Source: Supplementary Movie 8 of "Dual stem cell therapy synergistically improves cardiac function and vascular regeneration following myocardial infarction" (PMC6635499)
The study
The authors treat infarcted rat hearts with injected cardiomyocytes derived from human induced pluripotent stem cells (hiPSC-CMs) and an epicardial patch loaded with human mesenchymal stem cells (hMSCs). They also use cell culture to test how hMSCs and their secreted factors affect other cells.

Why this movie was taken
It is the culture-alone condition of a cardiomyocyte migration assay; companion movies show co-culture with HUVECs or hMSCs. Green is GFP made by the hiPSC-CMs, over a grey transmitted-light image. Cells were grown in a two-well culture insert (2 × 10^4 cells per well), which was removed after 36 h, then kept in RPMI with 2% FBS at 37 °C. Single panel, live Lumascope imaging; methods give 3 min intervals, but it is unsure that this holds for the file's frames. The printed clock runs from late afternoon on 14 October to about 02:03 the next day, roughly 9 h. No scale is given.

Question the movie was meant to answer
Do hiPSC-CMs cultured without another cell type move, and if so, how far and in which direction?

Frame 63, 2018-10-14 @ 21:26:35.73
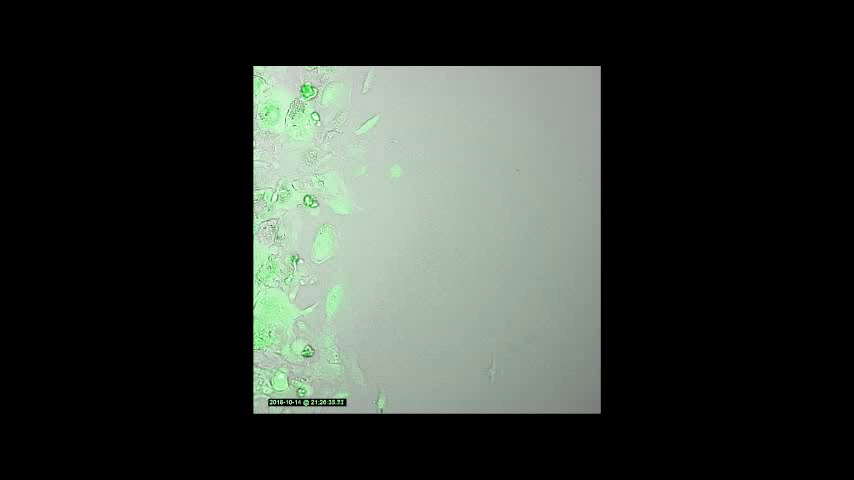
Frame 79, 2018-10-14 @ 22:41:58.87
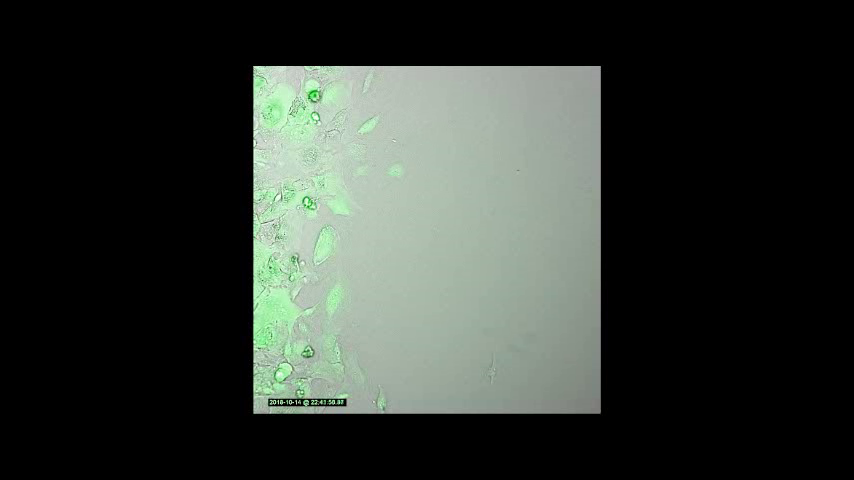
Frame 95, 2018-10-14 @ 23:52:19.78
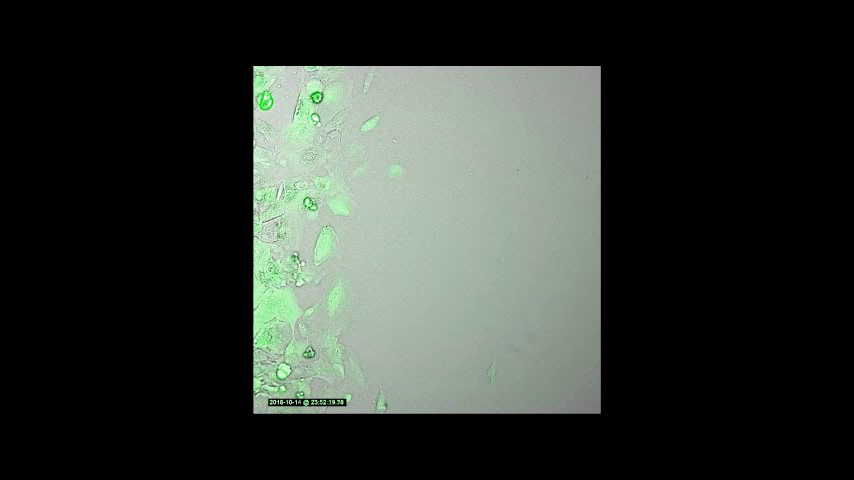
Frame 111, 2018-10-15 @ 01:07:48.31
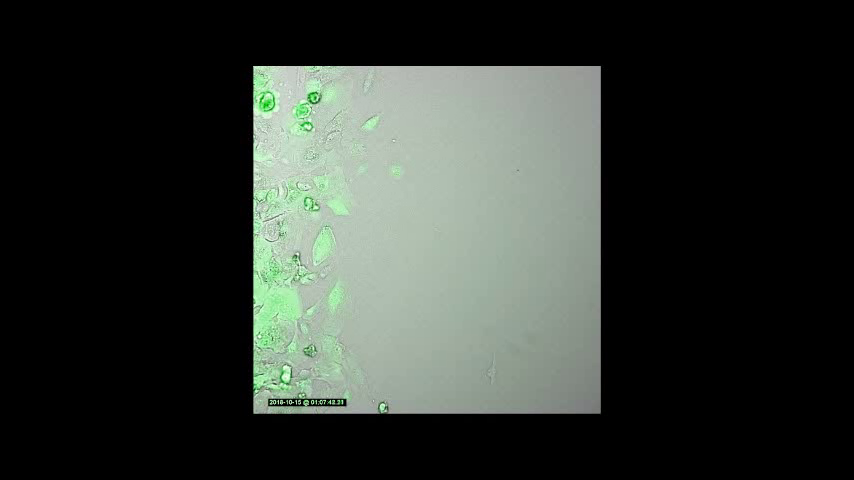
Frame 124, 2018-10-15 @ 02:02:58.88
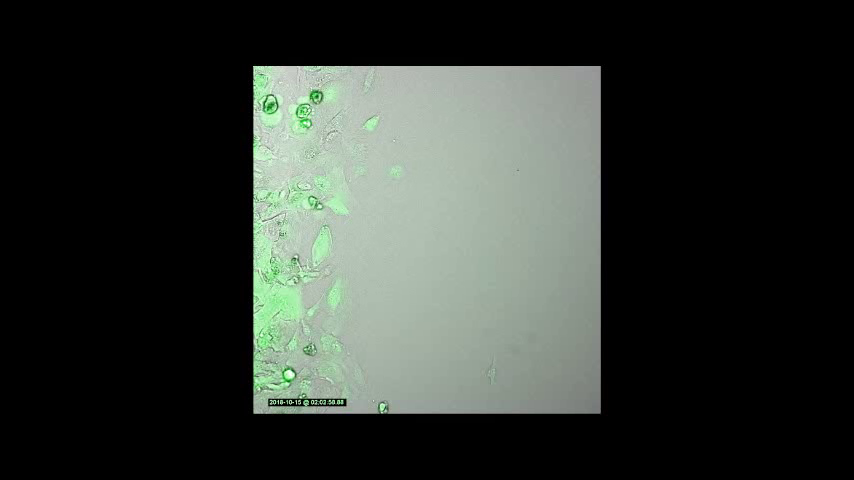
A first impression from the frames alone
Two bodies, or two lobes, that become one sphere: possible cell-in-cell event or regressing furrow. Seen: a large spread GFP-positive cell rounds from about 21:16. A very bright sphere then sits against or inside a ragged GFP-positive sheath for about two hours. Around 23:52-00:27 a line divides the rounded body into two halves, from 00:42 to 01:07 it is two stacked lobes with a waist, and by 01:27 it is a single smooth sphere. The notes record the lobe re-emerging briefly at about 01:42 and 01:57. Known from other work: poorly attached cells can be taken into neighbours (entosis), and cardiomyocytes often fail cytokinesis, with furrow regression and cortical shape oscillation. Inference: the sequence fits either process better than simple death, because this cell shows no obvious ring of blebs or balloon. Two overlapping rounded cells, a large vacuole or a persistent cortical bleb remain possible.

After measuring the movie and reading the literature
One rounding cell repeatedly bulges and smooths out
One green cell in a heart-muscle-cell culture rounds up, pushes a large bulge out of one side that shrinks and returns over hours, and is a smooth ball when the movie ends; this looks like ordinary blebbing of a rounded cell, with no second cell seen going in, although an abortive division cannot be ruled out without a nuclear label.

Nothing in this movie marks chromosomes or membranes, there is one focal plane, and images come every 5 min. The cause of the shape changes is therefore untested, and everything below concerns one cell.

The cell is a spread, GFP-positive cell near the lower margin of an hiPSC-CM culture. For more than four hours it is flat with a single brighter centre. Around 21:26-21:31 it pulls in its edges and rounds. The reader's sequence of shapes is real: a bright body with a ragged lobe, a dark line near midnight, an hourglass from 00:42 to 01:07, and a smooth sphere at 01:27.

The reading of these shapes does not hold. In transmitted light the 'inner sphere' is the cell's own thick centre, already present before rounding. The 'second body' is part of the same outline, at one side. It draws in and out along the cell's axis and returns twice after the first smooth sphere, at about 01:43 and 01:58. Axis ratio ranges from 1.09 to 1.91 at frames 74-111 and is 1.04 at sphere frames. With the same fit a nearby round cell holds 1.05, SD 0.04, against SD 0.20 in this cell; that is a single usable control.

No cell is seen going in, and a small neighbour that touches it stays outside. A regressing furrow should be one midline event; here the line is intermittent and the lobe comes back. Division remains possible. So does overlap: a true two-body pair sits elsewhere in the field, but it keeps its shape and does not merge.

I favour one weakly attached cell with a large bleb that extends and retracts, at about 65%. Against a special status for it, most other rounded cells that I followed here later show GFP balloons or halos and look as if they are dying; the focal cell shows none by the last frame, but may be heading there. Of six rounded cells followed, only this one cycles. Outline volume falls early and cannot decide between one cell and two. In Movie 10 one round cell has passing lobes, but they move around the cell; Movie 9 cannot be scored.

The paper uses the movie as a migration control, and Supplementary Fig. 15 is too coarse to show this cell. Slow myosin-driven shape change in rounded fibroblasts (PMC4275901) and one-sided blebs (PMC4328143; PMC10778383) are known. What is left is one unlabelled example in another cell type.

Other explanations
1. Failed division with furrow regression, ~12%. For: rounding, midline line, hourglass, then one sphere. Against: the line comes and goes; halves are unequal and one is ragged; the lobe returns twice after the sphere; hourglass more than 3 h after rounding. Needed test (chromosome label) is missing, so it stays open.

2. Two overlapping rounded cells, ~10%. For: one focal plane, the basal line at 15-36, and a true pair elsewhere in the field: the middle cell forms against a small round body at frames 46-50 and stays two-bodied at least to frame 110. Against: in that pair the outline of the fitted body is stable (ratio SD 0.05) and the two never become one; in the focal cell the possible neighbour stays behind as a flat patch at 65-86.

3. Early stage of the death seen in neighbours, as a separate cause, ~8%. For: neighbours round and balloon. Against: no balloons by frame 124. It can also coexist with the favoured view.

4. Cell-in-cell (entosis), ~3%. For: sphere in a sheath. Against: no cell seen entering (0 events); final object is smaller; the small neighbour below touches it from ~106 but stays outside at 114-124.

5. Compression, focus or beating aliasing, ~2%. Against: the control cell is stable under the same fit. Fast beating sampled every 5 min could add jitter but is unlikely to remove a whole lobe.

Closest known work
Nearest opened: PMC4275901, rounded suspended 3T3 fibroblasts with slow irregular shape fluctuations over minutes, stopped by blebbistatin. Same: rounded cell changing shape over minutes. Differs: cells held by beads, no large polar lobe.

PMC4328143 (opened): zebrafish progenitors form one stable polar bleb under raised contractility, reversibly. Same: one-sided lobe. Differs: stable and migrating; here intermittent.

PMC10778383 (opened): one-sided blebbing in HT1080 cells, tied to vimentin distribution. Differs: drug induced, cancer cells.

PMC8880351 (opened): 5-min time-lapse of hiPSC-CM division and binucleation with rolled-up cells. Nearest to the division rival; chromosomal segregation was followed there and cannot be here.

PMC5505699 (opened): mitotic entosis, with host and inner cell labelled; no host seen here.

PMC4522647: leader blebs, abstract only.

Left as new: only one unlabelled GFP+ cell from an hiPSC-CM culture showing an intermittent one-sided lobe for hours. My two cardiomyocyte searches on blebbing and cell-in-cell gave no close match, which is weak evidence of absence.

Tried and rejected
Threshold segmentation lost the cell at 65-85 and merged the neighbour later; not used. Contour fit at 66-73 and at lobe frames after 111 caught the body only; not used as whole cell. Contour controls on the lower cell (poor outline) and the middle pair (one body only) are not used as whole-cell controls. Volume conservation as evidence: dropped, because it fails early (2834 to ~1200 px3) and does not tell one cell from two that fuse. Separating bodies by GFP minus red: dropped, colour too coarse. Period estimate: dropped, sampling too slow. Physical size from Supplementary Fig. 15: not used, panels may be rescaled.

